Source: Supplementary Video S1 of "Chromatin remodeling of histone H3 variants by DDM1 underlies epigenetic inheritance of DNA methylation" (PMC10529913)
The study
The authors ask how DDM1, a Snf2-like chromatin remodeling ATPase needed for DNA methylation in Arabidopsis, acts on nucleosomes containing different histone H3 variants, using genetics, ChIP-seq, cryo-EM, biochemical assays and microscopy.

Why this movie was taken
It is part of the live imaging of cycling Arabidopsis root tip cells, made to follow DDM1 and a histone variant through the cell cycle. This recording covers the transition from M phase to G1; a companion video covers G2 to M. The plants carry DDM1-GFP under the DDM1 promoter (a fusion reported to complement ddm1 mutants) and the histone H3.3 reporter HTR5-RFP under its own promoter. The frames appear to be a single merged panel, with GFP in green and RFP in red to orange; the colours are inferred from the tags. Confocal microscope (Perkin-Elmer UltraVIEW VoX). There are 32 frames; the frame interval, total duration and scale are not stated, and no clock or scale bar is visible in the frames seen.

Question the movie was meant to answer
Where are DDM1-GFP and H3.3-RFP in the cells over this part of the cell cycle, and does either signal change?

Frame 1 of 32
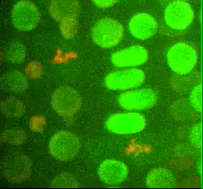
The growing root tip is a meristem in which neighbouring cells cycle out of step, so one view catches several cell-cycle stages. DDM1-GFP reports a remodeler that uses ATP to shift DNA around histones and so lets methyltransferases reach heterochromatin. HTR5-RFP reports H3.3, a variant that is deposited independently of replication, typically in transcribed chromatin (PMC10932197), and stays in nucleosomes as chromosomes condense. The recording asks whether each protein stays with chromatin through division and whether its level changes as daughter nuclei enter G1.

Two cells are now in mitosis, probably in late prometaphase or metaphase: their chromatin is packed into ragged plates with protruding arms, lying across the long axis of the cell file, with no nuclear outline. H3.3 dominates these chromosomes. DDM1 is at most a trace there, roughly 15 to 20% brighter than the cytoplasm, and far below interphase nuclei. That suggests DDM1 is mostly off condensed chromatin, either dispersed into the cytoplasm or reduced in amount; some of the trace could be out-of-focus or leaked signal.

Interphase nuclei hold DDM1 inside, but at very different levels. A stack of four flattened nuclei next to one mitotic cell is so rich in it that the signal is saturated, so H3.3 is hard to judge there. Several small nuclei have relatively more H3.3 together with some DDM1; they may be early G1 or a different cell type, which a single frame cannot settle.

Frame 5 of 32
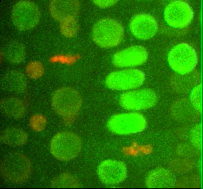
Both dividing cells hold their chromosomes at the equator, and the far cell, the one further from the DDM1-rich stack, completes its alignment. Its H3.3-marked arm that stuck out toward one pole is drawn in early, and after a brief tilt the chromosomes settle into a thin, nearly straight plate across the file. The cell below the stack flattens its plate at first, but the plate stays thick and ragged. Probably spindle microtubules, unlabelled here, are pulling paired kinetochores toward balance at the equator, while arms swing into line; some of the change could also be plate rotation. Neither cell has separated its chromatids.

H3.3 stays on the chromosomes throughout, as expected for a histone built into nucleosomes. DDM1 remains only a faint trace over the plates, slightly weaker below the stack than at the start, so alignment does not bring it back. Interphase nuclei keep their DDM1, and the mild dimming across many of them probably reflects bleaching rather than regulated loss.

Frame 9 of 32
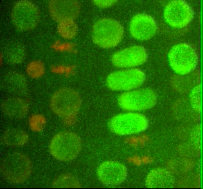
Both dividing cells have entered anaphase: sister chromatids have separated and are moving to opposite poles along the file. After holding as single plates, the two cells split within the same frame interval, although one plate was straight and the other ragged. By the next frame the gap has about doubled in the far cell and widened less in the other. In other eukaryotes, such abrupt release follows APC/C activation and separase cutting of cohesin; spindle microtubules then probably pull kinetochores poleward and push the poles apart.

H3.3 travels with both chromosome sets, as expected for a nucleosomal histone. Each set is dimmer than the parent plate, plausibly because the chromatin is shared in two, though focus and bleaching may contribute.

DDM1 has not returned to the separating chromosomes; the faint trace over the plates becomes weaker still as they split, and is now at most a tenth above the cytoplasm. The cell below the stack keeps a diffuse haze around them, consistent with some DDM1 dispersed in the cytoplasm, while interphase nuclei retain theirs.

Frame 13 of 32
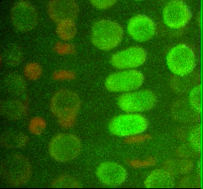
Both dividing cells have reached the end of anaphase and are probably entering telophase. Most of the separation is already done: the sets move apart only by a further sixth or so, and stop about halfway through the interval, so poleward movement is essentially finished. Each H3.3-marked set then changes from a ragged cluster with loose arms into a smooth bar, most clearly in the far cell, where the bars begin to thicken at the end. Trailing arms have probably been drawn in and the chromosomes packed side by side, which in other cells helps a new envelope enclose them as one nucleus. Neither envelope nor phragmoplast is labelled here, so those steps cannot be seen.

H3.3 remains on both sets in each cell. DDM1 still shows no clear enrichment there, while the cytoplasm between the sets below the DDM1-rich stack keeps its diffuse haze. Chromosome separation and clustering therefore come before any visible DDM1 return. The small H3.3-rich body brightening in the far cell's file, beside a round nucleus, is probably a nucleus drifting into focus, not new H3.3.

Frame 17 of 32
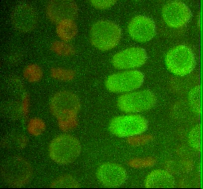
Both dividing cells are now in telophase, and their daughter chromatin is beginning to loosen into nuclei. Each H3.3-marked set thickens gradually along the file. The far cell's bars become broader and dimmer, one of them nearly oval, while those below the DDM1-rich stack become smooth, rounded rods. The sets no longer move apart, so this is expansion in place, probably chromosome decondensation with nuclear envelopes re-forming around them. Spreading the same H3.3 through a larger volume would dim it without any histone loss, though bleaching may add to this.

DDM1 still shows no clear accumulation in these daughters, and the cell below the stack keeps its cytoplasmic haze. Visible decondensation therefore starts before obvious DDM1 return; nuclear import may not yet be effective, or DDM1 may still be scarce.

Interphase nuclei keep DDM1 despite further dimming. The round nucleus beside the stack has a DDM1-poor centre, probably its nucleolus. A thin H3.3-rich nucleus sharpens at the tissue's outer side as neighbours fade, which suggests focus drift.

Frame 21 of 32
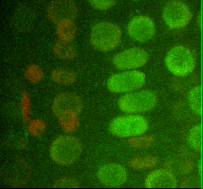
The daughters of both dividing cells are rebuilding interphase nuclei, and DDM1 is starting to return. In the far cell, the two H3.3-marked sets keep swelling into blurred ovals, the one nearer the H3.3-rich small nucleus rounding most. Their signal shifts gradually from mainly H3.3 to a mixture of H3.3 and DDM1. The daughters below the DDM1-rich stack also thicken and shift the same way. By now DDM1 itself stands about a quarter or more above the cytoplasm in all four daughters, having been barely distinguishable at the start of the interval.

The small H3.3-rich interphase nuclei nearby keep their H3.3-dominated balance, so RFP bleaching alone is an unlikely cause. H3.3 spreading through a larger volume adds to the shift but could not make DDM1 rise above its surroundings. Restored nuclear import through a re-formed envelope is the likely route; new synthesis may supply some of the protein. The haze around the daughters below the stack falls only in step with the general dimming, so the source stays open.

DDM1 remains far below the level in the stack nuclei, so the recovery is early. H3.3 is still present in all four daughters, and in the far cell's lower daughter it begins to thin at the centre.

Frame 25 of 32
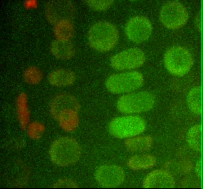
The daughter nuclei are now regaining DDM1 strongly, which confirms the early return. All four stand out clearly from their cytoplasm, by about half or more, and the balance keeps moving from H3.3 toward DDM1. Below the DDM1-rich stack, DDM1 brightens in both siblings, the lower one ahead, while older interphase nuclei hold steady or dim, so neither bleaching nor thinning of H3.3 explains the shift. The change is gradual, which fits continuing nuclear import through re-formed envelopes, possibly with new synthesis; the movie cannot separate these.

The daughters also keep swelling along the file, from bars into plump ovals, consistent with continued decondensation as they approach or enter G1. H3.3 remains in them, dimmer partly because it is spread through a larger nucleus, and in the far cell's lower daughter it now clearly leaves a darker centre, probably a nucleolus re-forming. DDM1 in the siblings below the stack is approaching that of the three dimmer stack nuclei, which have themselves faded; the far cell's daughters remain lower.

A compact, ragged, intensely H3.3-marked body without visible DDM1 enters at the edge of the view as the tissue shifts. It is probably another cell's mitotic chromosomes, already condensed, and fits the exclusion of DDM1 seen earlier.

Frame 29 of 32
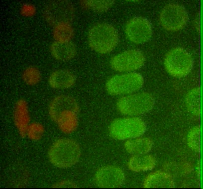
The four daughters are now taking on early G1 nuclear organisation, probably rebuilding nucleoli as DDM1 refills the surrounding nucleoplasm. The H3.3-poor centre deepens in the far cell's lower daughter, where H3.3 drops to about 60% of its level in the surrounding shell and DDM1 is reduced too. A shallower one develops in the lower daughter below the DDM1-rich stack, mainly in H3.3, since DDM1 still looks nearly even across it. Older interphase nuclei have similar dark centres. In other plant cells, nucleoli re-form around ribosomal genes as transcription resumes after mitosis; with no nucleolar marker here, that identity is inferred.

The daughters below the stack also keep thickening along the file, and their balance shifts further toward DDM1. Their DDM1 signal now holds roughly steady while most stack nuclei dim, and the two siblings match the three dimmer stack nuclei, leaving only the brightest clearly ahead. Because the whole field is fading, a steady signal probably means that DDM1 is still accumulating. H3.3 persists, fainter.

The H3.3-marked body at the tissue edge has become smoother, rounder and dimmer, so my mitotic-chromosome reading is less secure: it could be decondensing chromatin or a small nucleus shifting through focus.

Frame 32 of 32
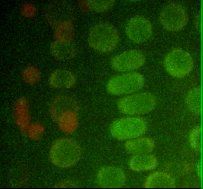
The daughters below the DDM1-rich stack continue into what is probably early G1, with DDM1 still slowly rising relative to H3.3. Their DDM1 signal holds while the stack nuclei dim, so they now equal or exceed three of the four, and the siblings barely enlarge, so the main swelling seems to be over. Continued nuclear import, new synthesis or both could supply this late relative gain. The H3.3-poor centre of the lower one deepens a little, probably as its nucleolus grows.

The far cell's daughters show no further clear gain. The upper one fades in both signals, while the lower keeps its DDM1- and H3.3-poor centre, probably a nucleolus. Bleaching and focus drift could hide a slow rise there.

Across the movie, DDM1 is no more than a trace on mitotic chromosomes and returns gradually after they begin decondensing, whereas H3.3 stays with the chromatin throughout. H3.3 ends fainter, and it fades more in the daughters than in a nearby H3.3-rich nucleus, but dilution in larger nuclei and focus drift prevent me from calling this active removal. The match with the stack does not show full recovery either, since those nuclei began saturated and have lost more than half their signal.

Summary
Root tip meristem cells copy and divide their chromatin while passing on its epigenetic marks, so it matters whether histones and remodelers stay on chromosomes. Here two cells complete mitosis among interphase neighbours. Frame interval is unknown, so times are frame numbers. At frames 1–7 their H3.3-marked chromosomes sit in plates carrying only a trace of DDM1. At frame 8 sister chromatids separate in both cells, most of the movement is done by frame 9, and it has stopped by about frame 11. By frame 17 the sets are thickening, probably as chromatin decondenses and envelopes re-form. By frame 21 DDM1 has risen above the cytoplasm in all four daughters, and by frame 25 it stands out strongly, most likely by nuclear import, perhaps with new synthesis. At frames 29–32 the daughters resemble early G1 nuclei, some with H3.3-poor centres that are probably nucleoli. H3.3 persists throughout but becomes fainter. At the end, DDM1 in the daughters below the stack equals that of three of the four stack nuclei, which have themselves faded; the far cell's daughters stay lower.

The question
The movie answers this partly: location clearly, amounts less so. H3.3 stays on chromosomes from alignment through anaphase and into the daughter nuclei (frames 1, 9, 17). DDM1 is largely absent from mitotic chromosomes: a trace 10–20% above cytoplasm over the plates, weaker still in anaphase. An H3.3-bright body with no DDM1 at frames 23–25 makes RFP leakage an unlikely full explanation of that trace. In the companion G2-to-M video, DDM1 drops abruptly in a nucleus as its chromosomes condense. DDM1 then reappears in all four daughters after decondensation begins (first hints at frames 17–18, visible at 21, clear at 25). Because older nuclei dim meanwhile, bleaching cannot explain this gain. H3.3 fades in the daughters more than in a nearby H3.3-rich nucleus (about 45% against 25% of the in-plane signal from frames 14–16 to 32), but dilution, including swelling out of the focal plane, and focus drift prevent attributing this to removal. The movie does not show that DDM1 causes any H3.3 change; comparing *ddm1* mutants would test that.

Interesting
1. Small nuclei are H3.3-rich, with modest DDM1 that fades in step with other interphase nuclei (frames 1–32). They could be non-cycling cells or a distinct cell type, rather than early G1, since they do not gain DDM1 as the daughters do. The contrast is clear, its cause uncertain. Cell-type and S-phase markers, with lineage tracking, would test it.

2. The daughter nuclei below the stack move closer together from about frame 13 to 32, closing roughly a sixth of the distance between them, while the far cell's pair drifts slightly apart. This could be migration toward the new cross wall, perhaps along cytoskeletal tracks. I am moderately sure of the approach, since nuclear swelling and tilt contribute. Membrane and microtubule markers in 3D, plus cytoskeletal inhibitors, would test it.

3. Two separated cells enter anaphase within the same frame interval (frames 7–8). This could be chance or shared timing from an earlier common division or local cue. With one pair, chance is likely. Longer recordings of many divisions, compared with randomised timing, would test it.

